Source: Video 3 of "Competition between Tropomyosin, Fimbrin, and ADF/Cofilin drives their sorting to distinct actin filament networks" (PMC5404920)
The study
The authors rebuild actin filament networks from purified proteins in a microscope flow chamber and use multi-colour TIRF microscopy to ask how three fission yeast actin-binding proteins, tropomyosin Cdc8, fimbrin Fim1 (an actin crosslinker) and ADF/cofilin Adf1, affect each other's association with filaments.

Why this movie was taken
It pairs Cdc8 with Fim1. There are no cells. The mix holds 1.5 µM Mg-ATP actin (15% Alexa 488-labelled, skeletal muscle actin), 2.5 µM Cdc8 (Cy5-labelled) and 250 nM Fim1 (TMR-labelled), under conditions in which actin assembles. Three panels show the same field: actin (left, green), Cdc8 (middle, magenta) and Fim1 (right, red). Arrowheads, white in the first frame and yellow in the last, mark the barbed ends of two distinct filaments; the caption does not say which colour marks which. The printed clock is in seconds and runs from 0 to 425, about 5 s per frame. The caption gives a 5 µm scale bar, but none is visible in the first or last frame.

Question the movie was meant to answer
Where and when do Cdc8 and Fim1 associate with actin filaments when both are present, and does this differ between single and bundled filaments?

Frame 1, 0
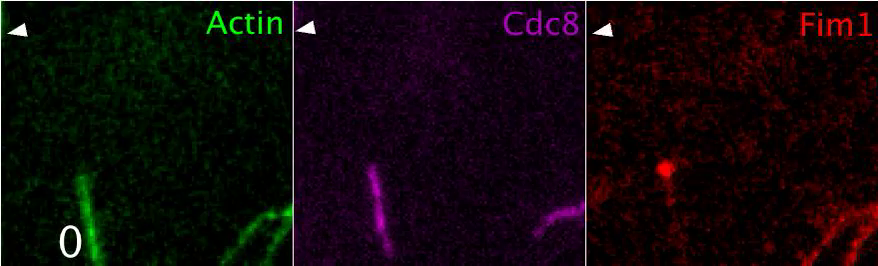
The system is a minimal actin network built from three purified proteins. Actin monomers add mainly at the fast-growing barbed ends. Cdc8 is a coiled-coil dimer that is known to bind weakly alone but to link end to end along a filament, so it loads cooperatively as continuous coats. Fim1 has two actin-binding domains, so one molecule can bridge neighbouring filaments and hold a bundle together. In fission yeast, Fim1 is concentrated in endocytic actin patches and Cdc8 on the contractile ring and cables. The experiment asks whether the two proteins exclude each other, and whether bundling shifts the balance.

Assembly and binding are already under way at clock 0. The filament on the left carries Cdc8 along most of its visible length, while Fim1 is faint there apart from one bright spot at its upper end, which could be a Fim1 cluster or an aggregate. On the two closely spaced curved filaments opposite, Fim1 lines both, whereas Cdc8 occupies only a stretch of the outer one. The proteins are therefore already unevenly distributed, but one frame cannot show whether they compete. The arrowhead marks a barbed end at the field's edge, and most of the field is still free of filaments, leaving room for growth and new contacts.

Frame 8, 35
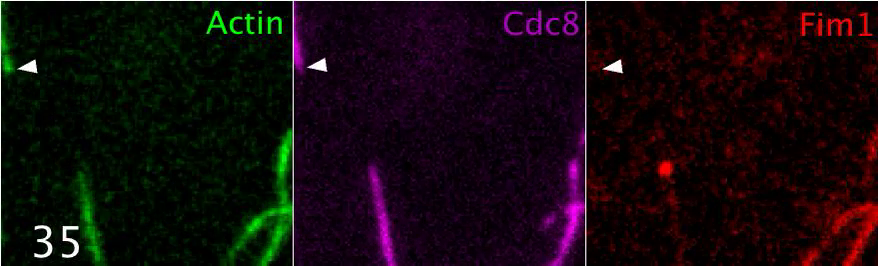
Actin is adding at the arrowed barbed end, which advances into the field over these 35 s, and Cdc8 follows it closely. Its coat reaches almost to the growing tip while no Fim1 is visible there, so Cdc8 dominates new polymer on what looks like a single filament. The left filament's Cdc8 coat reaches the bottom of the view by clock 5, as expected if dimers join an existing cable end to end. Its upper end does not grow, so it is probably a pointed or blocked end.

The curved pair changes by recruitment of another filament. Until clock 20 the inner curved filament carries Fim1 and almost no Cdc8, although its actin is no brighter than the single left filament. Its actin then roughly doubles by clock 30, just as a full Cdc8 coat appears, so a Cdc8-coated filament has probably swung or grown alongside it; Fim1 there rises only slightly. Cdc8 therefore arrived with its own filament and need not have loaded onto Fim1-bound actin. The segment rising along the far edge at clock 35, again Cdc8-rich and Fim1-poor, is probably part of the newcomer.

On the outer curved filament, the arch, Cdc8 is lost from the middle outward to leave a small remnant while Fim1 persists. That fits Fim1 displacing Cdc8, although crossing filaments make assignment uncertain.

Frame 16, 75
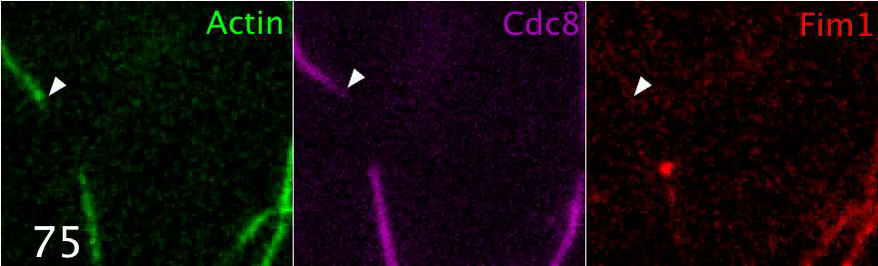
Actin keeps adding at the arrowed barbed end, and Cdc8 keeps coating the new polymer. The filament swings while it grows, including a sideways jump between clock 50 and 55, so not all of its newly visible length is new assembly. Cdc8 follows close behind the tip but is dimmer over the last stretch at clock 60–75. That fits a cooperative cable extending onto freshly made actin with a small delay, though filament motion between channel exposures could mimic a gap. Fim1 gives at most a weak trace on this filament.

Fim1 replaces Cdc8 on the segment that appeared along the far edge at clock 35. Its Cdc8 coat starts bright and falls by more than half by clock 75, from the upper end down, while Fim1 nearly doubles and the actin does not thin. Loss of the filament cannot explain this, so it is the clearest sign yet of exclusion. On the arch, Cdc8's faint remnant dims after clock 55 and is close to background by 75, while Fim1 remains.

The inner curved position keeps both proteins. Since it probably holds more than one filament, each protein may sit mainly on a different one. The left filament stays Cdc8-coated, with only a weak Fim1 trace below its persistent bright spot.

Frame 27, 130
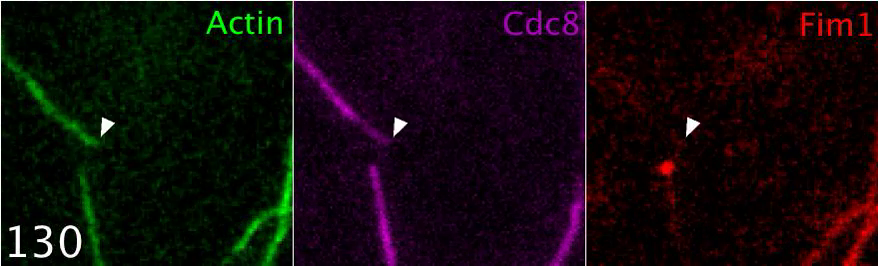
Barbed-end assembly continues on the arrowed filament, which lengthens between clock 75 and 130 and brings its tip close to the upper end of the left filament. The free portion bends and swings as it grows, curving toward its neighbour at clock 120 and away again by 130. I see no lasting contact, so Fim1 has not yet had a chance to bridge the two. Fim1 stays at a weak trace along this filament.

Cdc8 coats the filament at two levels. A bright coat covers the older part and stalls between about clock 105 and 125 while the tip grows on, so a stretch with roughly half that signal comes to cover 40–50% of the visible filament; the bright coat advances again by 130. The dim stretch reaches almost to the tip, so new actin is lightly coated promptly and fully coated later. Tropomyosin can run along both sides of a filament, so the two levels probably reflect one cable and then two. The filament takes different shapes in the actin and Cdc8 exposures at clock 95 and 100, but a dim zone that persists through many shapes is unlikely to be motion alone.

On the far-edge segment, Cdc8 falls further by about clock 100 and then stays low, while Fim1 and actin remain, which continues the replacement.

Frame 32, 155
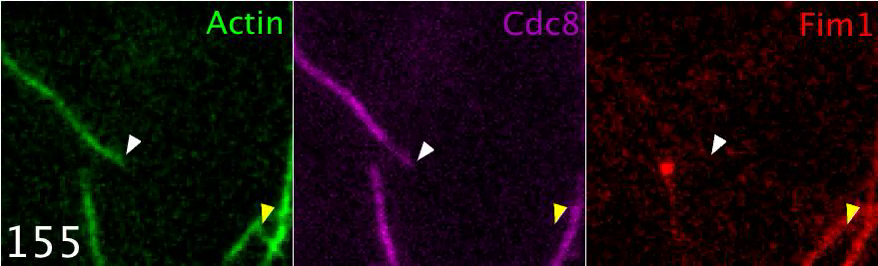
Both marked barbed ends are now elongating, in different surroundings. The white-arrowed filament keeps adding actin. Its free end bends close to the left filament's upper end at clock 145, then swings clear by 150, so the near-contact is not captured as a bundle. Fim1 gives only a weak trace along this filament, no stronger than on the left one.

The bright Cdc8 coat also advances, leaving a terminal stretch of similar length at 130 and 155, with a third to a half of the bright signal. Two levels that last this long support a first, partial coat that keeps up with assembly and a second that follows; the same study's Cdc8-only movie shows two Cdc8 cables loading separately on one filament. Tip lift-off could contribute.

A second barbed end, newly marked from clock 140, advances between the curved filaments at roughly the same speed. It lies beside Fim1-lined actin, with no clear Cdc8 at its tip. Close neighbours probably give Fim1 bridging sites there, but the crowded filaments obscure which protein is on which.

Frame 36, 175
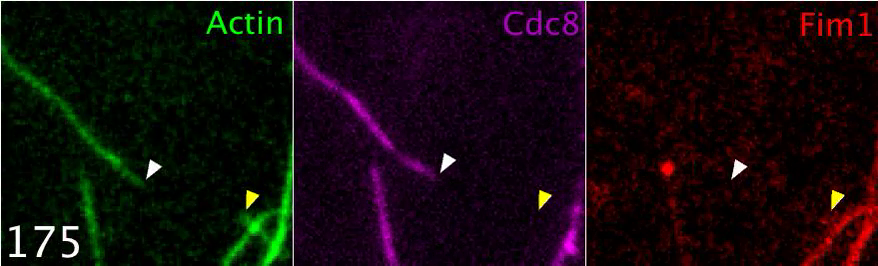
Both barbed ends keep adding actin, and the yellow-marked one now leaves its crowded surroundings. By clock 160–175 its actin makes a bright crossing with the outer curved filament, the arch, and a short tip projects beyond it. That projection carries no clear Fim1 or Cdc8, whereas Fim1 lines the arch up to the edge filament. A close neighbour to bridge may explain the difference. However, the arch's own actin was no brighter than a single filament, so how long each stretch has been exposed to Fim1, or freedom from Cdc8, could matter too.

On the white-marked filament, Cdc8 brightens first at the growing end. From clock 165 a strong short segment sits at the tip, still separated from the main coat by a dim zone. The strong coat therefore did not simply creep forward; a second stretch probably nucleated near the tip, as expected for cooperative end-to-end loading. A tip settling closer to the surface would also look brighter, but the dim zone behind it persists. Fim1 remains at a weak trace there.

Among the edge filaments, a brighter Cdc8 patch builds lower down from about clock 160. Overlapping filaments or local accumulation could explain it.

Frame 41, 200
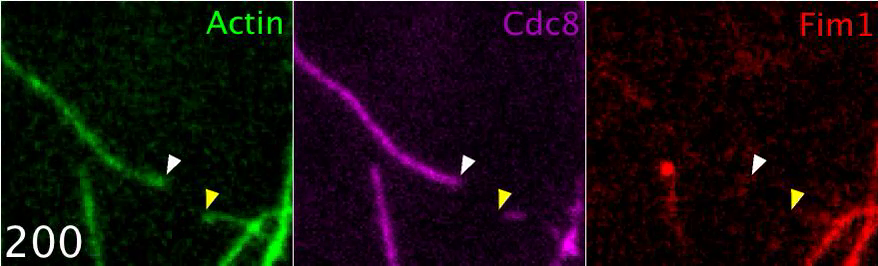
Cdc8 starts a new coat on the yellow-marked filament. Its barbed end has grown well clear of the Fim1-lined arch, and a short Cdc8 segment appears just behind the tip at clock 195 and is brighter by 200. Bare-looking actin separates this segment from the crossing, so the coat probably nucleated locally on the free stretch rather than spreading out of the crowded region. Fim1 remains on the arch but is not detectable on the projection.

On the white-marked filament, the tip-nucleated Cdc8 segment joins the main coat. The dim zone between them narrows at 180–190 and is nearly filled by 195–200, leaving strong Cdc8 almost to the tip. This is what is expected when two cables grow toward each other and dimers fill the gap. Both young filament ends thus favour local nucleation of Cdc8 on single-filament actin. The two barbed ends are now approaching each other, but they have not met.

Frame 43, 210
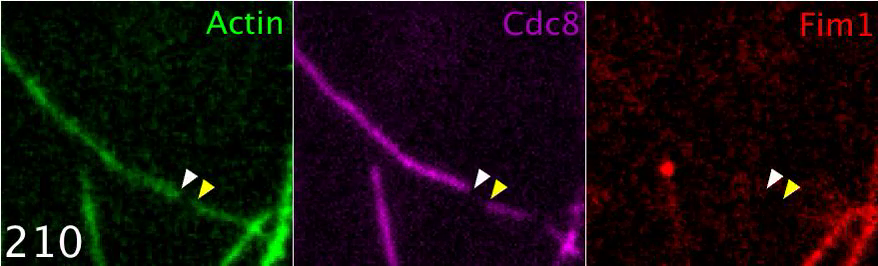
The two barbed ends have now grown and swung almost tip to tip, but a narrow gap still separates them at clock 210, so no overlap exists for Fim1 to bridge. Both filaments keep adding actin, and between 205 and 210 the yellow-marked projection also pivots into line with its partner, so bending as well as polymerization closes the distance. Because barbed ends face each other, any side-by-side overlap would be antiparallel; in other work Fim1 can bundle filaments in either orientation.

The young Cdc8 segment on the yellow-marked filament roughly doubles in length over these 10 s. It extends mostly toward the growing tip and probably a little back toward the crossing, as expected if dimers add to both ends of a nucleated cable. Cdc8 on the white-marked filament now reaches essentially to its tip. Fim1 stays on the arch and is not distinguishable from background at either tip, giving a clear starting state before contact.

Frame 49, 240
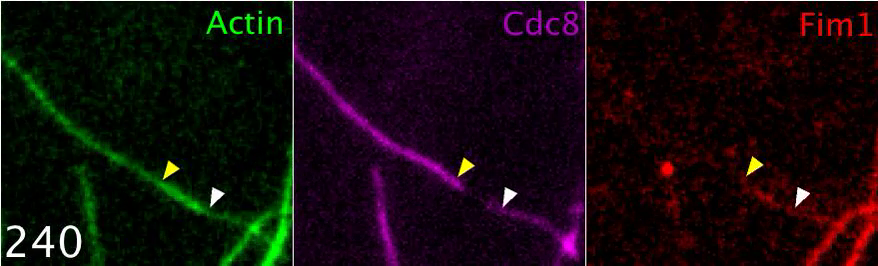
The two barbed ends have met and grown past each other, and the filaments now lie side by side as a two-filament bundle. The tips touch at clock 215. From 220 they separate in opposite directions, and actin between them is nearly twice as bright as the single filament, as expected for a lengthening antiparallel overlap.

Fim1 probably bridges this overlap. It is at background on both tips at 215, and a short streak appears between them by 225–230, within about 10–15 s of contact. By 240 it is a faint line that continues weakly toward the arch, while the single filament beyond the yellow tip keeps only its weak trace.

Cdc8 responds oppositely. The yellow-marked filament's cable spreads back to the crossing by about 220–225, but the two coats never join across the meeting point, where the newest polymer was still uncoated. Faint Cdc8 present there at 220–230 is gone by 235, and the main coat's edge begins to recede at 235–240, on actin already coated before contact. Simple lag behind assembly would not explain that loss. Fim1 is detected just before the loss, an order that fits Fim1 stripping Cdc8 from exposed cable ends but does not prove it.

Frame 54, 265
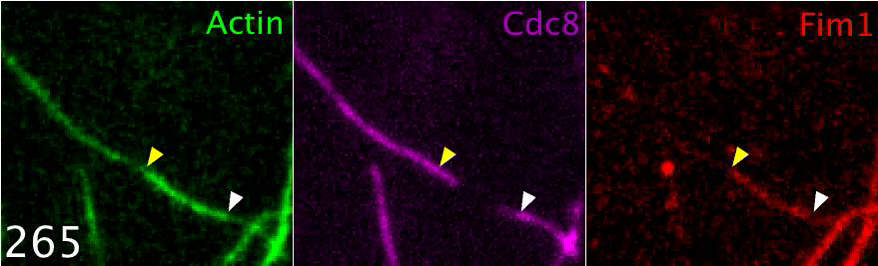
Fim1 now lines the whole antiparallel overlap as it lengthens. Both barbed ends keep growing past each other, nearly doubling the brighter two-filament stretch. Fim1 becomes a continuous line by clock 245–250 and then holds a roughly steady level, so each newly paired stretch soon reaches the same occupancy. It stops near the yellow-marked tip; beyond it the single Cdc8-coated filament keeps only a weak trace. Pairing therefore appears to set where Fim1 accumulates, probably because bridging with both actin-binding domains slows its release; in other work Fim1 leaves bundles about half as fast as single filaments [PMC6557641].

Cdc8 stays absent from the middle of the overlap, and its gap widens unevenly. The coat nearer the arch retreats mainly between 255 and 260, while the other barely moves until a slight retreat at 265. As the arch-side edge retreats, a brighter Cdc8 patch appears at the white-marked tip by 260 and stays behind as the tip moves on, perhaps Cdc8 briefly loading onto that filament's new polymer. Because the tips advance faster than the gap opens, Cdc8 still overlaps Fim1 in both flanks of the bundle. Fim1 may enter first and strip Cdc8 from the exposed cable ends with a delay.

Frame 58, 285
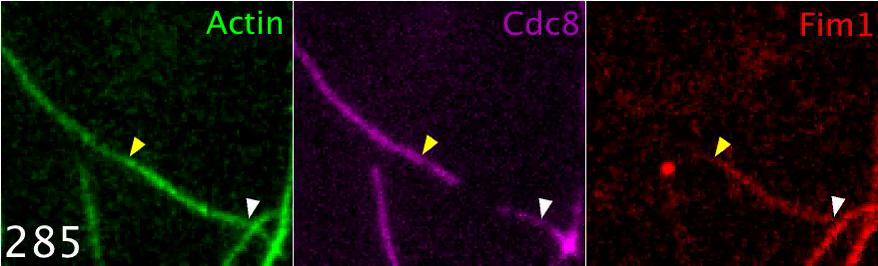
Both barbed ends keep elongating at similar rates, lengthening the antiparallel overlap by roughly 40–45%. The white-marked tip reaches the filament crossing near the arch at clock 285. Fim1 follows the overlap outward, staying close behind the yellow-marked tip and joining the Fim1-lined arch at the other end, while the single filament ahead of that tip keeps only a weak trace. Fim1 therefore keeps pace with each new stretch of filament pairing.

Cdc8 leaves in part. The gap barely widens, and the coat on the yellow-tip side holds its edge, so its shared stretch with Fim1 roughly doubles. Within that stretch, however, the most recently paired part drops to about half its earlier Cdc8 by 280, as the yellow tip passes, while the single filament ahead stays bright. If the mature coat is two cables, one may be lost soon after pairing and the other resist; general thinning would look similar.

The coat nearer the arch fades along its length, leaving a weak, uneven signal with the bright patch among its last parts by 280–285. Fim1 may therefore also break into a cable internally. Bleaching alone is unlikely, since the single-filament coat stays bright.

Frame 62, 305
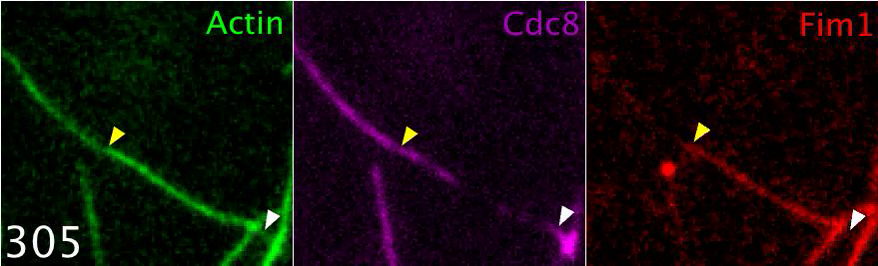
Fim1 keeps lining the antiparallel pair as it lengthens, and Cdc8 thins inside the bundle on both sides of the gap. The yellow-marked barbed end continues to advance. Fim1 fills in right behind it as a continuous line, while the single filament ahead keeps its bright Cdc8 coat and only a weak Fim1 trace. The white-marked tip runs into the bright edge filaments by about clock 295, where its further growth cannot be resolved.

Near the arch, the weak Cdc8 remnant fades almost completely by 305, leaving at most a faint patch. On the opposite side, the coat's inner edge still barely moves, but its older bundled stretch now carries about half, or less, of the Cdc8 on the single filament beyond the yellow tip. That contrast argues against general bleaching. It supports Cdc8 loss from within cables as well as from their ends, probably as Fim1 invades gaps between dimers or remodels the pair. A partial level that has lasted since about 280 suggests that some of a pre-existing coat resists Fim1, for example a second cable on the same filament.

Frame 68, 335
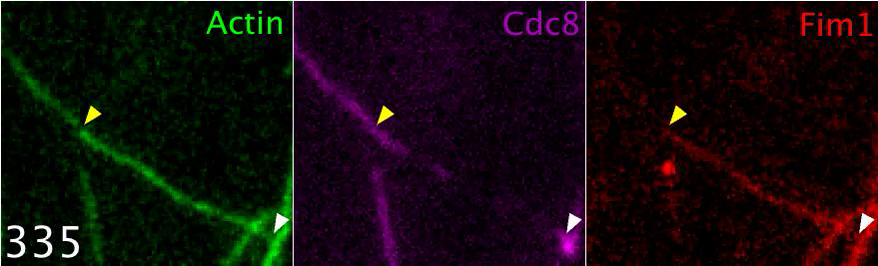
The Cdc8 cable inside the bundle now breaks up on actin that Fim1 lines throughout. On the yellow-marked side, the half-level coat falls to near background between its old inner edge and the stretch nearer the tip, and by clock 315 an isolated Cdc8 island remains. The island stays almost in place and is weak by 335, while the main coat's edge retreats toward the tip. This strengthens the case for internal invasion: Fim1 probably enters at a weak point or defect, creating new cable ends from which dimers can leave. The break opened within the stretch of coat that had nucleated near the white-marked tip, not at the place where that stretch had joined the older coat around clock 195, so that visible joint was not the weak site. Part of the dimming at 335 is a softer image, but the break appeared earlier.

Near the arch, the last faint Cdc8 patch flickers until 330 and is not distinguishable at 335. The yellow-marked barbed end still advances, with Fim1 close behind it and the single filament ahead still Cdc8-coated. The bundle passes close to the left filament's upper end, but that filament keeps its Cdc8, and I see no clear new bridging.

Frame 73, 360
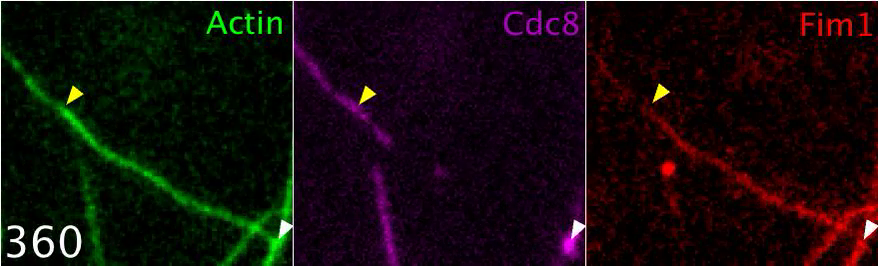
Cdc8 keeps retreating toward the yellow-marked tip along actin that Fim1 already lines. The Cdc8 island shrinks from a short streak to a faint spot by about clock 345, then persists in place to 360. The Fim1 line is strong again from 340, so the island's loss is not just the softer image at 335. The last dimers probably sit on a small protected patch, or turn over slowly.

The main coat's inner edge recedes gradually toward the tip. The barbed end advances at least as fast, so the stretch carrying both proteins is maintained or slightly lengthened. This fits two steps on each new stretch: Fim1 enters soon after pairing, and Cdc8 leaves later. By 355–360 the bundled coat looks uneven just behind the tip, possibly another internal break.

The single filament ahead stays Cdc8-coated, with at most a Fim1 trace near background. The left filament keeps its Cdc8, again arguing against bleaching.

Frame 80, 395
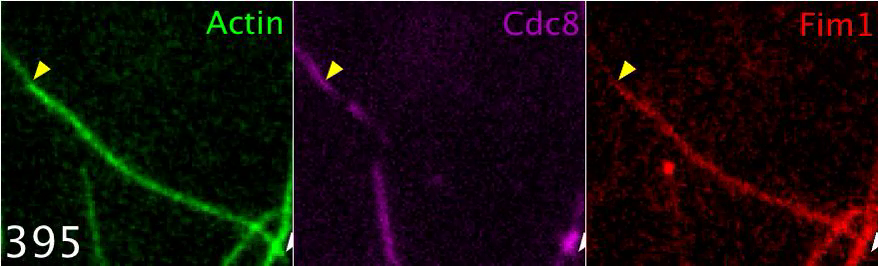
The yellow-marked barbed end keeps lengthening the bundle with Fim1 close behind it, and the Cdc8 coat there breaks again. At clock 370 the coat still runs through the paired stretch, though unevenly. By 380 a gap has opened just behind the tip, cutting off a second Cdc8 island that stays in place. By 395 the island's inner part has dimmed, leaving a short bright core with a faint tail, while Fim1 lines the whole region.

The gap lies on actin that paired only after clock 360, yet it lost Cdc8 before older paired actin deeper in the bundle did. My picture of a front retreating steadily toward the tip was therefore too simple. The gap opened where the coat was already relatively dim while the filament was single, and the island's core sits on what had been one of its brightest stretches. Fim1 probably enters wherever the cable is sparse, and the exposed ends then shed dimers. The first island flickers but remains as a faint spot.

Ahead of the tip and on the left filament, Cdc8 persists, so its marked loss remains local to the bundle.

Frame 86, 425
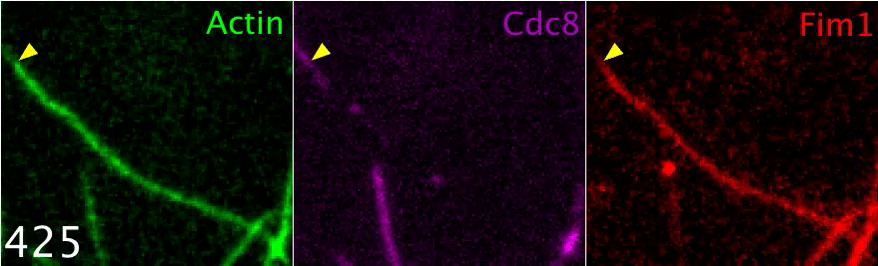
Fim1 now occupies almost the whole antiparallel bundle, and Cdc8 is reduced to remnants. The yellow-marked barbed end keeps adding actin and nears the field's corner by clock 425, with Fim1 continuous almost to its tip. The second Cdc8 island loses its faint tail by about 405–410; its short core stays in place and fades by about half between 415 and 425. The first island still flickers at its old position, so a few dimers probably persist at protected sites or exchange slowly.

The coat nearest the tip recedes slightly at its inner edge and becomes dim and patchy by 425, on actin that was mostly single-filament at 395. Newly paired polymer is thus losing Cdc8 too. Little single filament remains in view ahead, and it also looks weaker, so part of that dimming may be optical.

The left filament keeps its Cdc8 coat and only a weak Fim1 trace. Its Cdc8 has dimmed by about a quarter since the tips met, so bleaching or slow loss contributes, but the bundle has fallen to background over most of its length. Overall, the movie supports Cdc8 dominating single filaments, while bundling favours Fim1, which enters quickly; Cdc8 then disappears gradually and piecemeal.

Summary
Actin monomers add at barbed ends, Cdc8 dimers link end to end into coats, and Fim1 bridges neighbouring filaments. Until clock 210, the white-marked filament grew as a single filament with only a weak Fim1 trace. Cdc8 coated new polymer in two levels, dim almost to the tip and bright behind; a bright segment nucleated near the tip from about 165 and joined the main coat by about 195. The yellow-marked filament emerged from a Fim1-lined, crowded region and nucleated its own Cdc8 segment at about 195. The barbed ends met at 215 and grew past each other as an antiparallel overlap. Fim1 appeared there by 225–230 and was continuous by 245–250. The flanking Cdc8 coats never joined, and coated actin began losing Cdc8 at about 235. Fim1 then followed the lengthening overlap closely, while Cdc8 left more slowly. The coat nearer the arch had almost gone by 305. The other dropped to about half soon after pairing, then broke up, leaving one island by 315 and a second by 380. By 425 Fim1 lined almost the whole bundle, with Cdc8 reduced to small spots and a dim patch near the tip. Cdc8 on the left filament dimmed by only about a quarter after the tips met.

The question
Cdc8 dominates single filaments, and Fim1 accumulates where filaments pair, entering within about 10–15 s while Cdc8 disperses over tens of seconds to minutes. The movie answers where and when clearly for one bundling event. Clock 155–210 shows Cdc8 with little Fim1 on single filaments; 225–305 shows Fim1 entering the overlap as Cdc8 is lost; 315–425 shows the remaining coat fragmenting. A far-edge segment also swapped Cdc8 for Fim1 between 35 and about 100. The left filament argues against general bleaching. Fim1 preceding loss of coated Cdc8 fits displacement, but there is no Fim1-free overlap in this movie. The weak Fim1 trace on single filaments could be sparse binding or signal leaking from another channel. The crowded edge filaments are ambiguous, carrying both signals.

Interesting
1. Cdc8 breaks internally, leaving stationary islands (315–425). The first break did not open at the one joint seen to form between two cables; the second opened where the coat was already dim. Sparse coating may let Fim1 in. The islands are clear, but this cause is a guess. Single-molecule Fim1 on coats of known density would test it; photobleaching an island would distinguish stable dimers from exchange.

2. Cdc8 is gained and lost in two levels: dim then bright on single actin, and about half then near zero after pairing (280, then 310 on one stretch). Two cables, one on each side of a filament, could explain both. The same study's Cdc8-only movie shows two cables loading on one filament. I am confident of the levels, less of the cause. Calibrated single-cable brightness would settle it.

3. The curved filaments carry strong Fim1 from clock 0, although their actin is no brighter than a single filament, and a bright Cdc8 patch persists, fading, among them to 425. Fim1 may line Cdc8-free single filaments, or dim partners may be unresolved; the Cdc8 may belong to an unbridged filament. My confidence is low because filaments overlap. Sparse bundles of known polarity, or super-resolution imaging, could test this.

